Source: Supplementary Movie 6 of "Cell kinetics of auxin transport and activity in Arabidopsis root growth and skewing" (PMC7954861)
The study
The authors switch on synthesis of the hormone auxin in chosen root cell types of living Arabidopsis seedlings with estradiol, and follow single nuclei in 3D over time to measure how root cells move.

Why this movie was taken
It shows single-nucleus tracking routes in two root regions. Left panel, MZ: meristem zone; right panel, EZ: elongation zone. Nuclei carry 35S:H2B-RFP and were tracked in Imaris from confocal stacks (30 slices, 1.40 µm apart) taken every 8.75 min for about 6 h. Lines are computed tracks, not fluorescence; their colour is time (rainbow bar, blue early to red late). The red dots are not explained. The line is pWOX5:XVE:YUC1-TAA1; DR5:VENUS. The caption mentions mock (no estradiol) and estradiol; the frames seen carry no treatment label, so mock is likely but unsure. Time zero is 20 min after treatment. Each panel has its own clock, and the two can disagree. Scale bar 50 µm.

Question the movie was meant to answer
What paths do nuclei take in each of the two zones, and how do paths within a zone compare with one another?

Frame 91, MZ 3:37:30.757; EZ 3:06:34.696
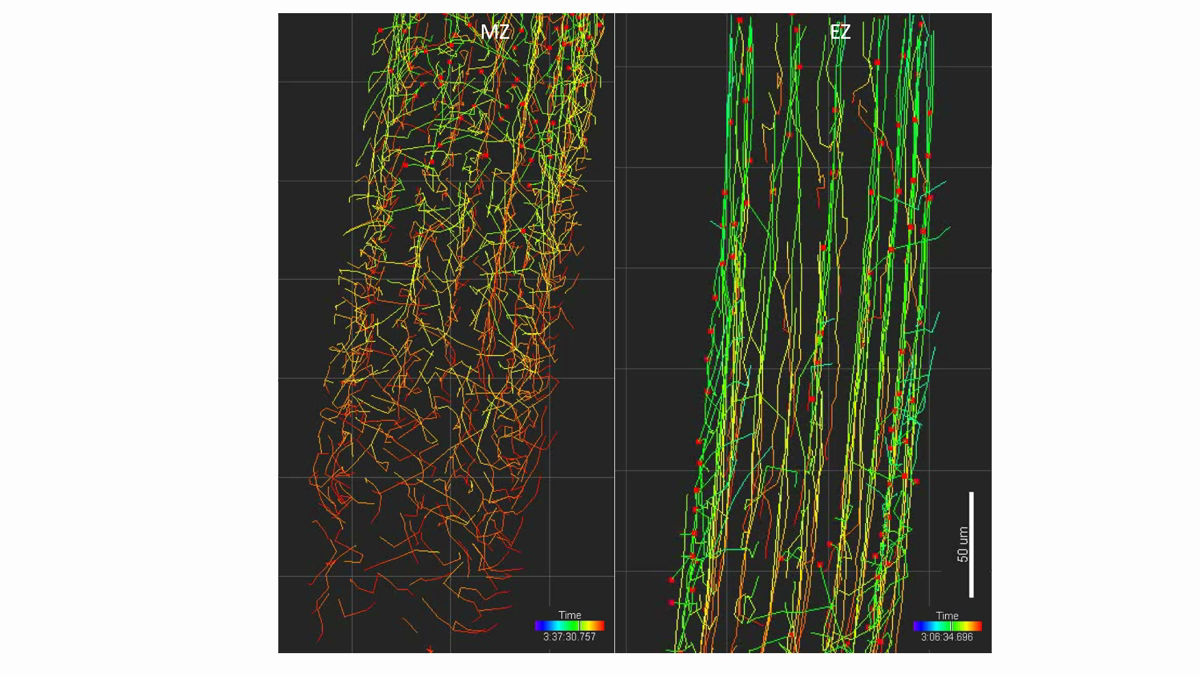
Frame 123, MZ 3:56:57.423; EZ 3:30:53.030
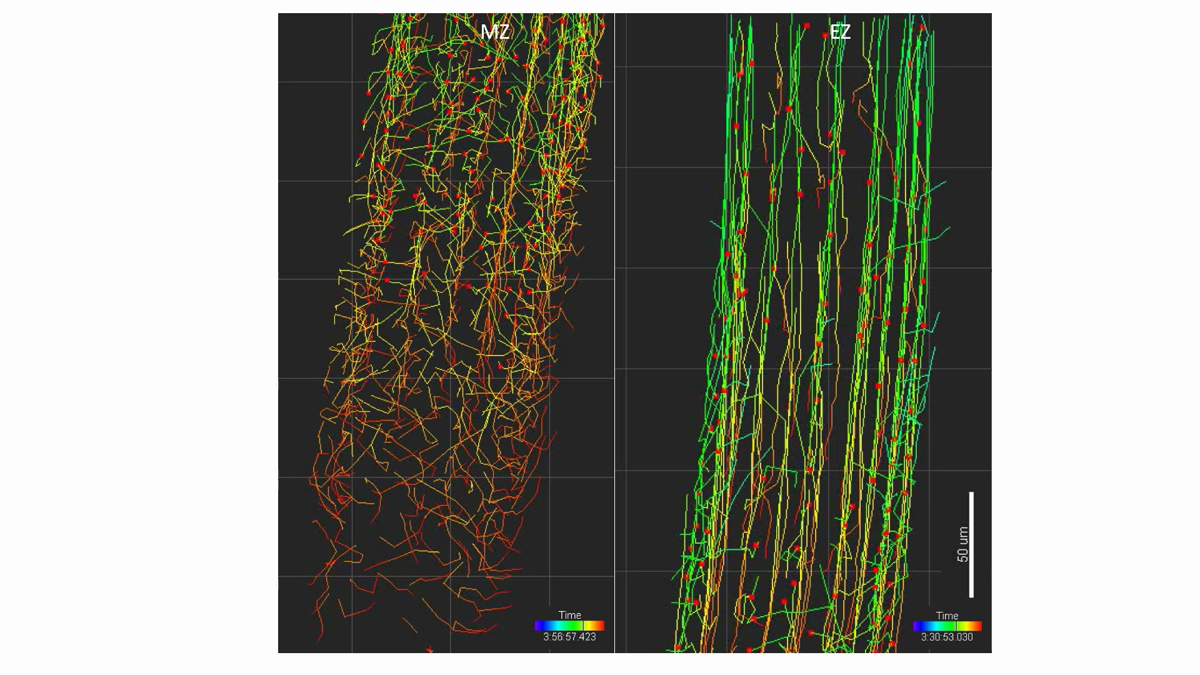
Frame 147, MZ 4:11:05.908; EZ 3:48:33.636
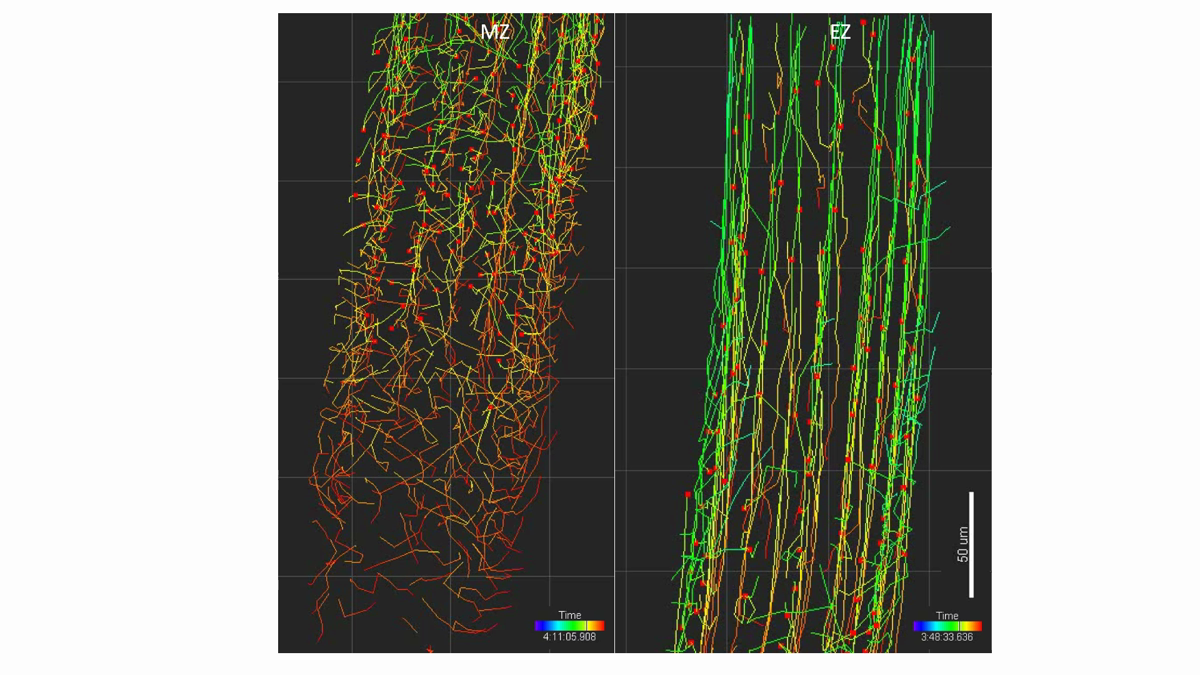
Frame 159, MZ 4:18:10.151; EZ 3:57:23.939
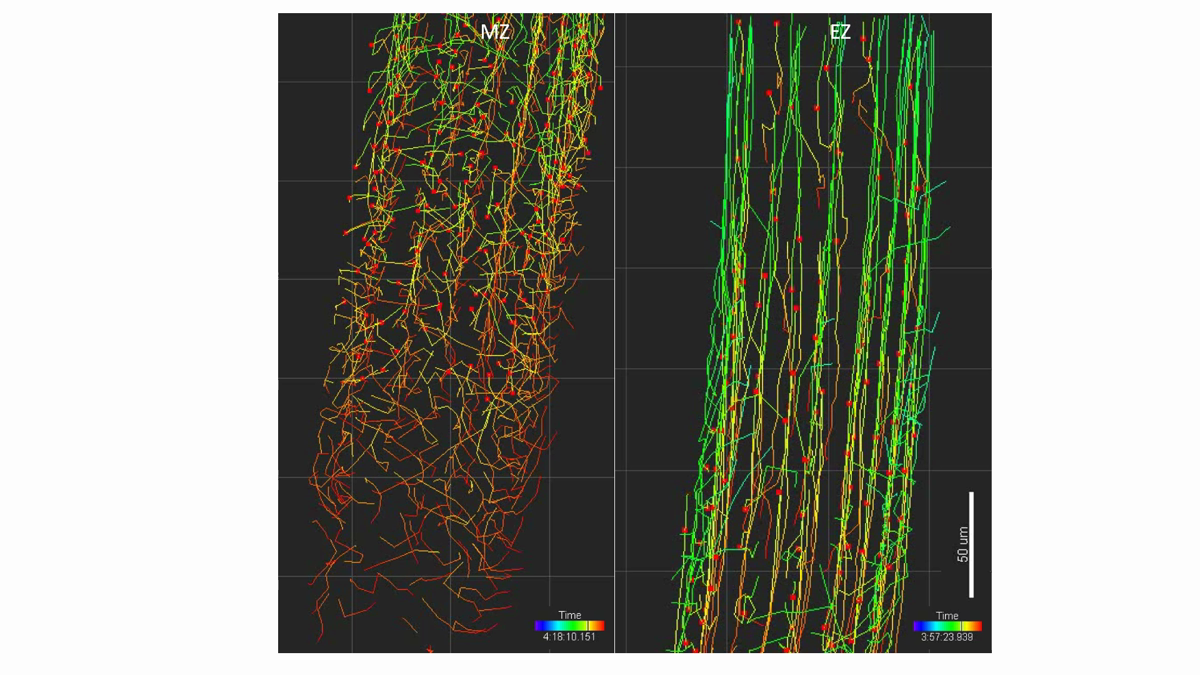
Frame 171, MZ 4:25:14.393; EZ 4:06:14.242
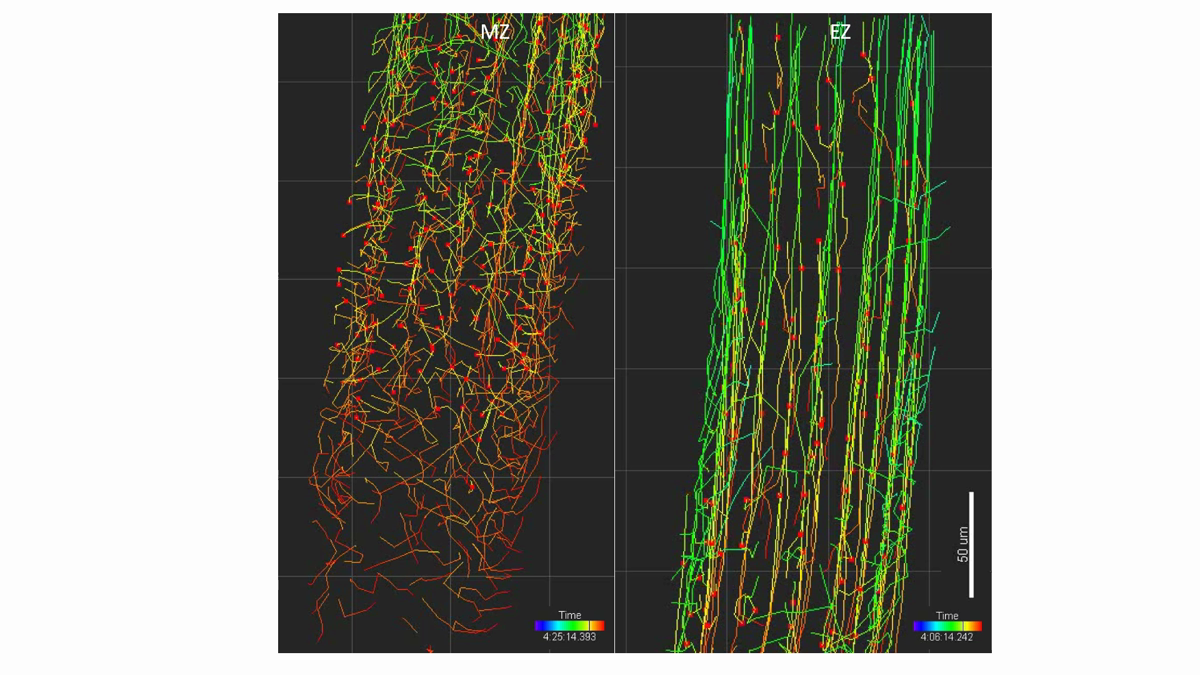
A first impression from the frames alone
Drawn meristem routes do not follow the displacement shared by the meristem nuclei. Seen: marked meristem nuclei advance tipward together by about 14–20 µm per stack (shared scale assumed). The drawn links are mostly only 3–7 µm long and point shootward almost as often as tipward. Nuclei lie about 6–7 µm apart, so they travel two to three spacings between stacks. Toward the tip, only about 1% of nuclei matched by the shared step are joined by a line, no more than by chance. Inference: nearest-neighbour linking has probably replaced real paths with jumps between different nuclei. Speeds, straightness or apparent randomness taken from these meristem routes would then be wrong, while the elongation-zone routes remain broadly usable.

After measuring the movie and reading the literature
Root-tip cell tracks probably hop between neighbours
In this movie of one root, the tip nuclei move forward together by 14-20 micrometres between images, but the drawn tracks show short steps in all directions, as expected if the software kept joining each nucleus to a different nearby one.

The decisive test, relinking the raw 3D stacks after removing the shared motion, could not be run. What follows measures a mismatch in one root; its cause is inferred.

A growing root pushes its tip forward, so in a fixed field of view every meristem nucleus is carried along at nearly the tip's speed. The movie's routes are meant to show that ride. In the tip half of the meristem they do not.

I located the red dots in each stack and compared successive stacks. Displacements between dots give one sharp peak, a common step of about 21 µm early, falling to 14 µm. In the tip half 487 of 796 dots find a partner at that step, against 9% for control displacements, with a spread of only 1.2 µm. The dots are current positions: the line colour beneath them follows the clock.

The drawn lines disagree. A line joins 58 of 487 true-step pairs, against 23 of 211 control pairs, which is chance. The 227 unambiguous links are about 5.6 µm long and point tipward half the time. Shifting the dots rigidly and joining nearest neighbours also gives short links without direction, though shorter (3.9 µm) and without the small rightward bias of the real ones. The test does find true links elsewhere: 224 of 579 in the upper meristem, 153 of 208 in the elongation zone.

Raw fluorescence agrees on the motion. In Supplementary Movie 1 the one untreated meristem moves as a block, 14-23 µm per stack, its left and right halves differing by under a micrometre. The Methods give a 9-15 µm maximum linking distance. The tracker most likely hops between neighbours.

This matters because the paper reads these routes as opposing motion from skewing. Its Fig. 2b shows mixed-sign meristem velocities behind a tip advancing at about 115 µm/h. Of seven lines, the two that keep growing fast have uncoordinated meristems. But growth speed is not a complete account: early pWOX5 roots move about as fast as pAPL yet appear coordinated, and so do early 20 nM IAA roots.

The doubt is already in print. A reviewer asked whether the tracks were a program glitch; the authors answered with skewing and gave no error rate in the passages read. The principle is known, and an earlier study tracked root nuclei in a frame moving with the tip. What is new is the measurement.

Skewing itself is not disproved. The ablation movies were not examined, and small rotations in depth would escape these projections.

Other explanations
(1) Genuine opposing skewing motion, the authors' reading: about 6% as the main cause of these routes. For: ablation and vertical-stage movies are reported to show skewing (not opened here). Against: 486 matched tip-half pairs share one vector with SD 1.2 µm; left and right links do not oppose in projection (dx +0.64±0.42, n=125, and +1.65±0.46 µm, n=102); raw halves move together. Skewing may exist without these routes showing it.

(2) Asynchronous division, raised by a reviewer: about 2%. It cannot hide a common 15 µm step in 487 of 796 dots.

(3) Stale dots, or tracks drawn in another frame: about 1%. Dot hue follows the clock.

(4) The line test cannot find links: rejected as sole cause, since it finds 153 of 208 in EZ and 224 of 579 in upper MZ.

(5) Separate claim, not shown: that auxin-restored coordination is partly a tracking effect of slower growth; about 50%. For: of 7 lines, the 2 that move >9 µm in every stack (Con, pAPL) have uncoordinated meristems and the 5 slowed lines are coordinated. Against: early pWOX5 at about 14.6 µm per stack is largely coordinated, while pAPL at about 13-15 µm is not; 20 nM IAA is coordinated even in its early fast phase. So no single speed threshold works. Different automatic Max Distances could reconcile this but are not given.

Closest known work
PMC7954861 (source, opened): reviewer suspected mis-tracking, authors rejected it; no displacement or linking test found.

Nearest other paper, PMC3120859 (opened): Arabidopsis 35S::H2B::YFP roots at 10 min, 10 µm nuclear spacing. Nuclei were mapped in a frame moving with the root tip, and linked by simulated annealing. Same kind of sample; differs in removing the shared motion, and does not examine this paper.

PMC5882970 (opened): unambiguous tracking typically needs displacement below half the particle spacing; here about 2-3 spacings in 2D. Same principle, not roots.

PMC6446972 (opened): 35S::H2B-mRFP1 roots, about 13-min intervals, tip-following, drift-registered, traced by eye.

PMC5498147 and PMC10671601: seen in search only, not opened.

Left as new: only the measurement in this one movie that tip-half links match chance while dots share a 14-21 µm step.

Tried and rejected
Two early dot detectors failed or missed most dots; a 4x4 matched filter replaced them, checked by overlay. The first Movie 1 run gave zero motion for Con, probably because the template caught the static timestamp; two repairs crashed; the final run worked, though its CLE40 left-right value is unreliable (SD 20.8). The first reader's 1% linked was not reproduced. 'Elongation routes broadly usable' is only partly supported: 49-81% of matched pairs are joined, but only 62 of 221 and 146 of 364 EZ dots match the single shared step, as expected for a stretching zone, and lower-EZ links average only 2.6 µm tipward. A single speed threshold across lines fails for early pWOX5. Whole-root skewing was not tested.

